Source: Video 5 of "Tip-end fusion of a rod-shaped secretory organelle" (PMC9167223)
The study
The authors use primary human umbilical vein endothelial cells (HUVEC) to study how Weibel–Palade bodies (WPB), rod-shaped secretory organelles that store von Willebrand factor (VWF), fuse with the plasma membrane, and what part is played by Slp2-a, a protein that binds Rab27a and membrane lipids.

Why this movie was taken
To follow Slp2-a on an individual WPB in a living cell stimulated to secrete. The cells express wild-type Slp2-a fused to GFP (green) and VWF-RFP (red), which marks the WPB cargo; overlap of the two appears yellow. Histamine, which raises intracellular calcium, was added to 400 µM during acquisition. Confocal time-lapse, a single merged panel with black borders at the sides. The matching figure stills cover 7.3 × 7.3 µm; the movie appears to show the same small field, but this is not stated. The supplement gives 12 frames per second, which may be playback speed; no clock or scale bar is visible in the frames seen.

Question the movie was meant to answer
How are Slp2-a and VWF distributed on the organelle over time after histamine, and how does this relate to its exocytosis?

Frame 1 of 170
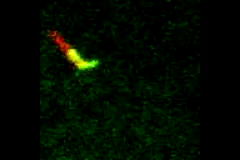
This endothelial cell stores von Willebrand factor in a Weibel–Palade body, a membrane-bound rod kept stiff by VWF packed into parallel tubules. In endothelial cells generally, Rab27a on the organelle's cytosolic face recruits effectors such as Slp2-a, whose C2 domains can bind acidic plasma-membrane lipids and so could tether the organelle. Histamine, through its receptor, raises calcium and triggers fusion; the VWF then loses its tight packing and the rod typically rounds up as cargo escapes. The experiment asks where Slp2-a sits before, during and after that step.

Here the organelle still looks unfused: VWF-RFP is held in a slim, slightly bent rod, roughly 3 µm long if the field matches the figure, with no rounding or dispersing cargo. Slp2-a-GFP is unevenly distributed, strong over about half the rod and reaching one tip where VWF signal is weak, while the opposite end shows VWF with little Slp2-a. This may be a genuine membrane domain, perhaps where Rab27a or plasma-membrane contact is concentrated, but two overlapping organelles, or movement between channel exposures, could also contribute. Faint Slp2-a-GFP signal elsewhere probably includes a cytosolic or plasma-membrane pool, though it is close to noise. Nothing yet shows a histamine response.

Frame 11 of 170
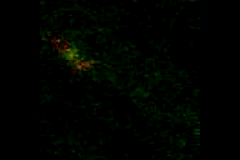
The Weibel–Palade body keeps its rod shape over most of this interval, so its VWF is probably still packed and the organelle unfused. Slp2-a stays concentrated on the same half. VWF runs the whole length of the rod and is strongest within that half, so a Slp2-a domain on one continuous organelle is likelier than two abutting organelles. The persistence of the pattern also weakens the earlier suggestion of movement between channel exposures.

Late in the interval the balance shifts at the bent end: the tip that was rich in Slp2-a first shows relatively more VWF, then both markers dim abruptly, leaving residual Slp2-a mainly mid-rod and VWF toward both ends. Slp2-a may be leaving the tip, or the organelle tilting. However, the faint surrounding Slp2-a signal dims too, so a focus shift, perhaps from adding histamine, is the likelier cause of the overall loss. The remaining VWF still traces the rod, with no clear rounding or spreading cargo, so this is not yet evidence of exocytosis.

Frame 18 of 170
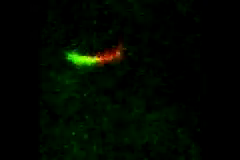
The Weibel–Palade body slides lengthwise past its Slp2-a zone without releasing cargo. While the rod swings from oblique to nearly transverse, its leading end advances by more than 1 µm and its middle by about 0.7 µm, if the field matches the figure, but the Slp2-a zone shifts by only about 0.3 µm. Slp2-a, mid-rod at the start, therefore ends up on the trailing half, the opposite end from the one it first occupied. Motor pull could draw the rod past a place where Slp2-a is held, perhaps a plasma-membrane contact, or Slp2-a could move along the organelle membrane; the movie does not separate these.

Both markers fade and return more than once. At the end Slp2-a brightens abruptly, but VWF and the faint surrounding signal rise in the same step, so a return to focus explains this better than recruitment. VWF is then about as strong in the Slp2-a half as in the other half and continuous between them, which fits one slim, curved, still-packed organelle carrying an off-centre Slp2-a zone. No cargo release is visible.

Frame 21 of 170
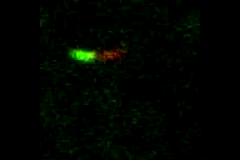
The Weibel–Palade body keeps its Slp2-a zone over one half, with no sign of cargo release. The zone stays bright at its core, but it shortens from about 1.7 to 1.3 µm, if the field matches the figure, and VWF fades along the whole rod, including the junction. The faint surrounding Slp2-a signal falls by more than half over the same step, so a loss of focus or a tilt explains the fading better than loss of cargo or of Slp2-a.

The shallow curve bends the other way near the junction, then straightens. A rod stiffened by continuous VWF tubules should not flex easily there, so a local weakness in the packing is possible. VWF nevertheless extends under the Slp2-a half, which favours one flexible rod over two abutting organelles. The Slp2-a half looks slightly blunter, but the change is too small to call rounding. VWF forms no expanding patch, so fusion is not yet evident.

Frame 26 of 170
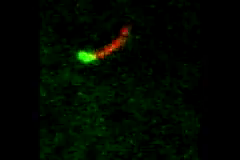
The Weibel–Palade body still holds its VWF. The cargo signal recovers and lengthens into a slim, curved arm, strongest at the end of the interval, so the earlier fading was loss of focus or tilting rather than release. The faint surrounding Slp2-a signal also rises, consistent with a focus change, so more of the arm may simply have come into the optical plane.

The arm's far end swings away while the junction with the Slp2-a-rich end stays nearly in place. That end is probably held, perhaps by tethering to the plasma membrane or cytoskeleton, while motor pull or cell movement displaces the free arm. Slp2-a draws into a slightly shorter, blunter cap in the last step; tilting, redistribution or early rounding could each explain this.

VWF can be followed without a break from the arm into the Slp2-a cap, although it is weaker there, which fits one flexible organelle with Slp2-a concentrated at one end. No dispersing cargo indicates fusion.

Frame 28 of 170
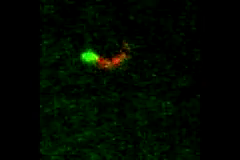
The VWF-containing arm has lost its gentle sweep and now bends into a hook: it dips beside the Slp2-a cap, then turns up to a faint, frayed-looking tip. The change comes in a single step, and its contour length stays roughly the same, so the arm has mostly flexed rather than emptied. The Slp2-a cap shifts only slightly and remains joined to the arm, supporting the earlier idea that this end is held while the rest moves.

Such sharp bending is unexpected if VWF tubules are tightly packed. Motor or membrane forces may be buckling an intact organelle, but the packing could also be loosening, even through an early opening to the outside; the slightly broader, patchier VWF near the cap fits either, as would motion blur. My earlier "unfused" reading is therefore less secure. Slp2-a remains concentrated in a compact, blunt cap, which could mark a membrane docking site, but no expanding VWF patch demonstrates exocytosis.

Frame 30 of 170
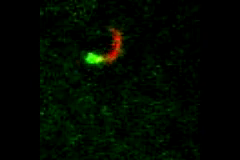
The VWF-containing arm swings up from the Slp2-a cap into a smooth, hook-like arc, its tip curling back toward the cap's side. This happens in a single step, after no visible change in the frame before. The Slp2-a cap shifts only a fraction of a micrometre, assuming the field matches the figure, so it still looks like the more restrained end. Pulling by motors or actin on the free arm is the likely cause, although cell movement or tilting could contribute.

VWF is again bright, continuous and slim along a similar contour length, which argues against cargo loss. The frayed, patchy arm that made me suspect loosened packing was therefore more likely blurred by motion or out of focus. The tight curve suggests an unusually flexible organelle. Slp2-a stays capped over one end, where VWF continues beneath it at about two-thirds of its strength in the arm, so the Slp2-a polarity survives the bending; no rounding or VWF release shows fusion.

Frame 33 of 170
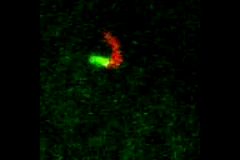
The Weibel–Palade body keeps flexing without releasing its cargo, and the bend is now concentrated close to the Slp2-a/VWF junction. The smooth arc becomes an elbow there, and the VWF arm folds back until its tip leans over the Slp2-a end. Such localised folding could mark a hinge, such as a gap in the VWF tubules, but VWF continues around the elbow into the Slp2-a end, so two separate abutting organelles are less likely; one bent rod seen partly edge-on could look similar. Motor pull or membrane movement probably drives it.

The Slp2-a cap lengthens back into a slim, tilted rod, so its earlier blunting was more likely tilt or focus than early rounding. Its junction end also shifts with the arm, so tethering there is looser than I suggested. VWF looks a little broader at the elbow, but it stays continuous and does not spread, so fusion is still not evident. Mid-interval, even the background noise repeats exactly, so the apparent pauses, including the one I noted earlier, may be duplicated images rather than real stop-and-go transport.

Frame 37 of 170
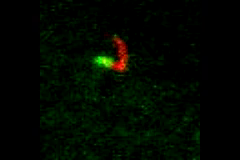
The Weibel–Palade body keeps its cargo while drifting as a whole, and its fold relaxes slightly. The VWF arm's tip swings back from over the Slp2-a end, moving about 0.4 µm if the field matches the figure, while the Slp2-a end follows by about half that. Both halves therefore travel together, which fits shared transport or cell movement with some flexing, and further weakens the idea of a firmly tethered Slp2-a end.

The elbow now lies within the VWF arm, beyond a short, bright VWF segment joined to the Slp2-a end. This corrects my emphasis on a hinge at the junction: the VWF-filled part itself bends. In the last step Slp2-a dims and becomes patchier, making the weaker VWF inside the cap easier to see, as expected if cargo continues into that end. Slp2-a loss cannot be separated from tilt or focus. VWF stays slim and continuous, without rounding or spreading, so exocytosis is still not evident.

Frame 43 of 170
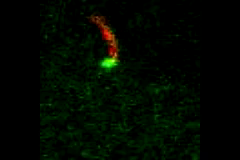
The Weibel–Palade body unfolds rather than secretes. Its elbow persists through most of the interval while the VWF arm straightens a little, then disappears in the last step. The short VWF segment beside the Slp2-a end swings into line with the arm, and the free tip advances about 1 µm if the field matches the figure, while the Slp2-a cap shifts only about 0.2 µm. Motor pull at or near the tip could draw the fold straight, although tilting of more of the arm into the optical plane could add to its apparent reach. The sharpest turn is now at the Slp2-a/VWF junction again, so the bend's position alone does not settle whether this is one organelle or two.

Slp2-a recovers to a bright, compact cap, so its earlier dimming was transient and not lasting loss. Weak overlap in the arm suggests some Slp2-a there, but motion between channel exposures could produce the fringe seen after the swing. VWF looks slimmer and patchier, yet its contour length is roughly preserved, with no rounding or spreading cargo to indicate fusion.

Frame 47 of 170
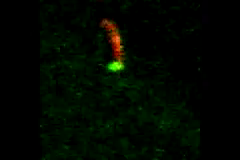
The Weibel–Palade body keeps its cargo and changes shape by flexing and drifting, not by secreting. The VWF arm first straightens, then bows again in the last step as its free tip swings back by about 0.5 µm, if the field matches the figure, while the Slp2-a cap shifts about 0.2 µm the same way. This reversal makes a steady pull at the tip, which I favoured for the unfolding, less likely; opposing motors or cell movement fit better. The pause before it may again be a duplicated image.

Mid-interval, Slp2-a overlaps VWF more along the arm's junction end and outer, convex side, then falls back to a thin fringe. Some Slp2-a may coat the arm, but the comb-like edge suggests motion between scan lines or channels, so this is not firm evidence of Slp2-a spreading and retreating. The cap stays compact and bright, and VWF, though slightly broader mid-arm, neither rounds up nor disperses, so fusion remains unshown.

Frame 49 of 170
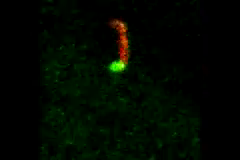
The Weibel–Palade body still flexes without secreting. After one apparently duplicated image, the VWF arm shifts sideways in a single step, back toward its convex side. Its tip moves about 0.4 µm and its base about 0.25 µm, if the field matches the figure, while the Slp2-a cap moves by only about 0.1 µm. The arm now rises from one end of the cap, making an L, and its bend is sharper near the tip. Because the base moved more than the cap, the junction is behaving as a flexible link. VWF extends past that corner into the cap, so a bend within one organelle is the simpler reading. Motor or membrane forces acting mostly on the arm are probably responsible.

The comb-like fringe along the arm has largely gone, supporting scan motion rather than spreading Slp2-a as its cause. Slp2-a stays bright in the compact cap, perhaps slightly rounder, and VWF remains slim and continuous, with no sign of fusion.

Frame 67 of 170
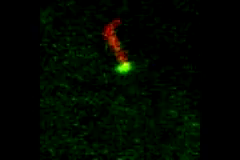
The Weibel–Palade body still holds its VWF, and its Slp2-a end now behaves like a pivot. The L opens early as the Slp2-a cap settles under the base of the VWF arm, and the cap then moves by only about 0.1 µm. Meanwhile the free tip, first hooked one way, straightens and then hooks the opposite way, before the arm leans over by more than 0.5 µm in its outer part, if the field matches the figure. This restores some support for tethering at the Slp2-a end, which I had judged weakened, although the membrane it contacts is not visible. Motor pulls in changing directions could flip the hook, but a curved organelle rolling about its long axis would look similar.

Slp2-a stays compact and bright, with more VWF overlap in the cap at the end. Cargo may extend into that end, or the two parts may overlie one another. VWF is patchier, but neither rounds up nor spreads, so fusion is still not evident.

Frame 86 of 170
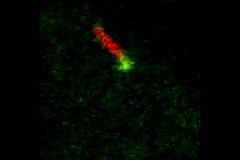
The Weibel–Palade body now regains the form of a stiff rod, pivoting about an end that hardly moves. Early on, the hooked outer part of the VWF arm straightens, then the arm leans further over, while the Slp2-a cap drifts only about 0.15 µm if the field matches the figure. This supports restraint of the Slp2-a end, and a straight arm fits VWF still packed in tubules, so the earlier hook was probably reversible bending or rolling, not lasting loss of packing.

The cap changes from a transverse oval to a rounder spot that overlaps VWF more at the junction, probably through reorientation. Late in the interval Slp2-a dims by about a quarter and becomes ragged, while VWF brightens slightly and its arm looks a little shorter and broader. The faint surrounding Slp2-a signal falls by about a third in the same steps, so a change of focus or detection is a likelier cause than Slp2-a leaving the membrane, although the brighter VWF means it was not a simple defocus of the whole organelle. VWF has not rounded or dispersed, so exocytosis remains unshown.

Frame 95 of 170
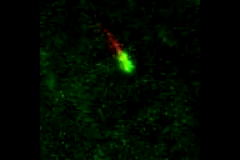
The Weibel–Palade body briefly shows cargo along its whole length. Midway through the interval, VWF runs down the arm, overlaps the Slp2-a region and reappears at the tip beyond it. This favours one rod carrying an off-centre Slp2-a zone over two abutting organelles, although movement between channel exposures could also place VWF past the cap.

In one step VWF then almost vanishes along the entire rod and the surrounding signal drops sharply, while the Slp2-a cap loses only about a fifth of its signal. VWF returns in the same place, first as a faint, tapering arm, so the dip was not irreversible release. The rod may have moved out of the optical plane around a Slp2-a end that stayed in it, as a membrane-held end might, or detection of VWF may have faltered. Slp2-a returns brighter over a plumper, longer cap about 1.1 µm long, if the field matches the figure, so its earlier raggedness was transient. With no rounding or spreading VWF, fusion remains unshown.

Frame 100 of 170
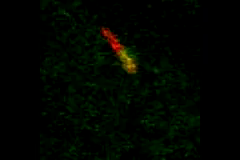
The Weibel–Palade body now shows VWF from one end to the other, in a nearly straight rod about 2.6 µm long if the field matches the figure. This strengthens the single-organelle reading, with Slp2-a concentrated over one end of a VWF-filled rod, and weakens the idea of two abutting organelles. VWF first returns along the faint arm, confirming that the earlier dimming was not cargo escape.

In the last step, Slp2-a falls by more than half over its end while VWF rises there, leaving strong overlap and some VWF at the very tip. Slp2-a may be leaving the membrane, but the surrounding Slp2-a signal halves at the same moment and earlier dips recovered, so a slight tilt or shift of plane, exposing cargo beneath a membrane-associated patch, is the likelier cause. The cargo stays slim and continuous, so any Slp2-a loss here would precede visible VWF release, and fusion remains unshown.

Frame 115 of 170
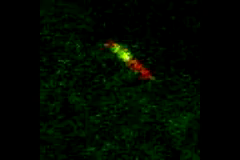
The Weibel–Palade body again slides lengthwise past its Slp2-a zone without releasing cargo, as it did early in the movie. After a brief dimming that also affects the surrounding signal, and during which the rod steps back about half a micrometre, Slp2-a returns strongly, so the loss I suspected was most likely a focus change rather than dissociation. Slp2-a then becomes central, with VWF on both sides, and finally sits nearer the opposite end. During this shift the Slp2-a zone stays within about 0.1–0.2 µm of one place, while the leading VWF end advances by about 0.8 µm, if the field matches the figure, most of it in the last few frames.

One possibility is that Slp2-a is held at a plasma-membrane contact while motor pull draws the rod past it; in HUVEC, long-range Weibel–Palade body movements run along microtubules and are braked by actin (PMC4760305). A Slp2-a patch moving along the organelle membrane could look similar. VWF continues under and on both sides of the zone, so a second, separate organelle or motion between channel exposures is less likely. The rod stays slim and similar in length, so fusion remains unshown.

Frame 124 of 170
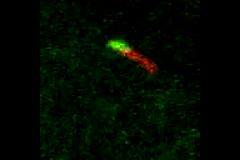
The Weibel–Palade body remains packed with VWF and again has a Slp2-a cap at one end. Following the rod's ends through its rotation, this is the end that carried Slp2-a at the start, so the zone has switched ends and come back, assuming the rod did not flip unseen between images. Early on, the rod advances about 0.4 µm along its axis, if the field matches the figure, while the Slp2-a zone barely moves, which extends the sliding-past pattern. VWF beyond the zone is lost from view, but VWF still reaches into the cap.

Afterwards, however, the Slp2-a cap and the far VWF tip both move back by about 0.3–0.4 µm. Slp2-a therefore travels with the organelle now, which weakens my idea of a fixed plasma-membrane contact and suits a mobile membrane patch, or a contact that itself moves. In the last step Slp2-a brightens while VWF in the cap stays about the same, so the overlap looks weaker without cargo having left; tilt, focus or recruitment could raise Slp2-a.

The VWF arm curves gently at its free end but stays slim, with total rod length near 2.6 µm and no rounding or spreading, so fusion is not evident.

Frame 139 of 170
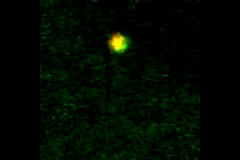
The Weibel–Palade body has very probably fused with the plasma membrane. Its rod form persists while Slp2-a dims and recovers, then between one recorded image and the next it collapses into a sphere about 0.9 µm across at its faint edge, if the field matches the figure. In other work, a rod keeps its shape for only 30–200 ms after the pore opens and then collapses to a spheroid as the VWF tubules become disordered (PMC4169479). A rod turned end-on should look no wider than its shaft, but this body is nearly twice as wide at half-maximum and stays round, so tilt is unlikely.

The sphere forms on the rod's axis, about 0.8 µm from the Slp2-a tip of a 2.7 µm rod and within about 0.1 µm of the centre of the Slp2-a zone. The VWF arm is therefore drawn into the Slp2-a end, which supports that end being docked and the pore opening there, although the pore itself is not resolved. Slp2-a brightens somewhat and now broadly overlaps VWF; it may have redistributed over the membrane, but the compact shape also superimposes the two signals. Their offset is under 0.1 µm, close to the fringe seen along the rod earlier, so it is probably channel misalignment. Total VWF signal is about unchanged, so most cargo has apparently not yet dispersed.

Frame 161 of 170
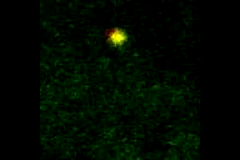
The rounded Weibel–Palade body stays round instead of lengthening again, which strengthens the reading that it has fused and its VWF has lost tubular packing. It drifts only about 0.25 µm, if the field matches the figure.

Slp2-a on the organelle falls by about a third within the first few images, then holds steady at roughly its level before the collapse, still overlapping most of the VWF. Some may have left after the collapse, but most stays, so the fused membrane has probably not flattened into the plasma membrane, which would let Slp2-a spread away. In other work, Rab27A likewise remains on rounded bodies that persist after transient fusion (PMC4169479).

A VWF zone with little Slp2-a appears along one side. The two markers stay offset by less than 0.1 µm on average in a constant direction that does not follow the organelle's movement, so channel misalignment explains most of it. A thin VWF streak seen there early does not persist, and no cargo can be followed outward. Total VWF dips by about a fifth late in the interval. Most VWF therefore stays put, as expected if large multimers leave slowly or through a narrow pore.

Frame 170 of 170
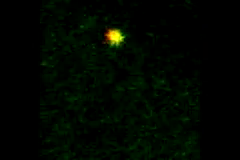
The fused Weibel–Palade body keeps most of its VWF and its Slp2-a to the end of the movie. It stays round, about 0.9 µm across at its faint edge if the field matches the figure, and drifts by only about 0.1 µm, so the collapse has not reversed. Slp2-a remains concentrated there even as the faint surrounding Slp2-a signal weakens. Slp2-a has therefore not visibly spread into the plasma membrane, which suggests the fused membrane persists as a distinct compartment.

VWF brightens again, so its late dip was not lasting loss of cargo. The side with little Slp2-a briefly separates further, with Slp2-a fringing the opposite side, then mostly overlaps before reappearing. The offset keeps one direction and an average size near 0.1 µm, so misaligned channels remain its likeliest cause, with some movement between exposures adding to it; Slp2-a-poor membrane remains possible. VWF forms neither strings nor an expanding cloud, so exocytosis is inferred from the collapse. A narrow pore or slow unfurling could be holding the large multimers back; VWF is immobile in bodies rounded by transient fusion in other work (PMC4169479).

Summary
Endothelial cells store VWF as packed tubules inside rod-shaped Weibel–Palade bodies. In other work, Rab27a recruits Slp2-a to such organelles, and histamine raises calcium to trigger their fusion; after fusion, VWF loosens and the rod rounds up. The movie has no clock, and about 102 distinct images are spread over its 170 frames, so I give times as frames.

From frame 1 to 133, one continuous VWF-filled rod stayed slim and kept its cargo. It drifted, bent into hooks (about frames 28–67) and restraightened (about 73–100), with Slp2-a mostly concentrated over one end. Twice the rod slid past a nearly stationary Slp2-a zone, which moved to the opposite end (about frames 9–18) and then back to its original end (about 105–117). Between frames 133 and 134, consecutive recorded images, the rod collapsed into a sphere about 0.9 µm across if the field matches the figure, which very probably marks fusion. To frame 170 it stayed round, with most Slp2-a and VWF retained. The moment of histamine addition is not marked.

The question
The movie answers this largely for position, less for mechanism. VWF filled the rod, including its Slp2-a end, while Slp2-a covered only part of it. Slp2-a dips before the collapse followed dips in the surrounding signal and recovered, so they show no loss or recruitment. The sphere formed within about 0.1 µm of the centre of the Slp2-a zone, about 0.8 µm from the Slp2-a tip of a 2.7 µm rod. This supports fusion starting at the Slp2-a end, though no pore or dispersing VWF is visible. Slp2-a brightened briefly, fell by about a third by frame 145, then stayed near its earlier level over the rounded cargo. One organelle cannot show that Slp2-a drives fusion. In the companion movie of Slp2-a lacking its C2 domains, rods also carry the protein, yet bodies round up and keep VWF with little of it. In the wild-type companion movie, at least one rounded body keeps a Slp2-a rim.

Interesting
Slp2-a moved relative to the rod and switched ends twice (frames 9–18 and 105–117). The rod may slide past a plasma-membrane contact, or Slp2-a may form a mobile membrane domain; at other times cap and rod travelled together. Confidence is fairly high in the relative movement, low in its cause. Simultaneous two-colour TIRF with a Rab27a or membrane marker, plus photobleaching, would test it.

The rod bent sharply and then straightened (about frames 28–100). VWF packing may tolerate strong, reversible flexing, or the tubules may contain a hinge. I am fairly sure of the bending, but not its cause. Fast three-dimensional imaging with motor or actin inhibition, and correlative electron microscopy, would separate these.

The rounded body kept Slp2-a and most VWF for 36 frames (134–170). This resembles transient fusion in other work, where rounded bodies retain Rab27A and immobile VWF (PMC4169479). Confidence is moderate for retention, low for whether the pore stayed narrow or closed. A lumenal pH reporter, extracellular dye or anti-VWF antibody, and Slp2-a depletion would test this.

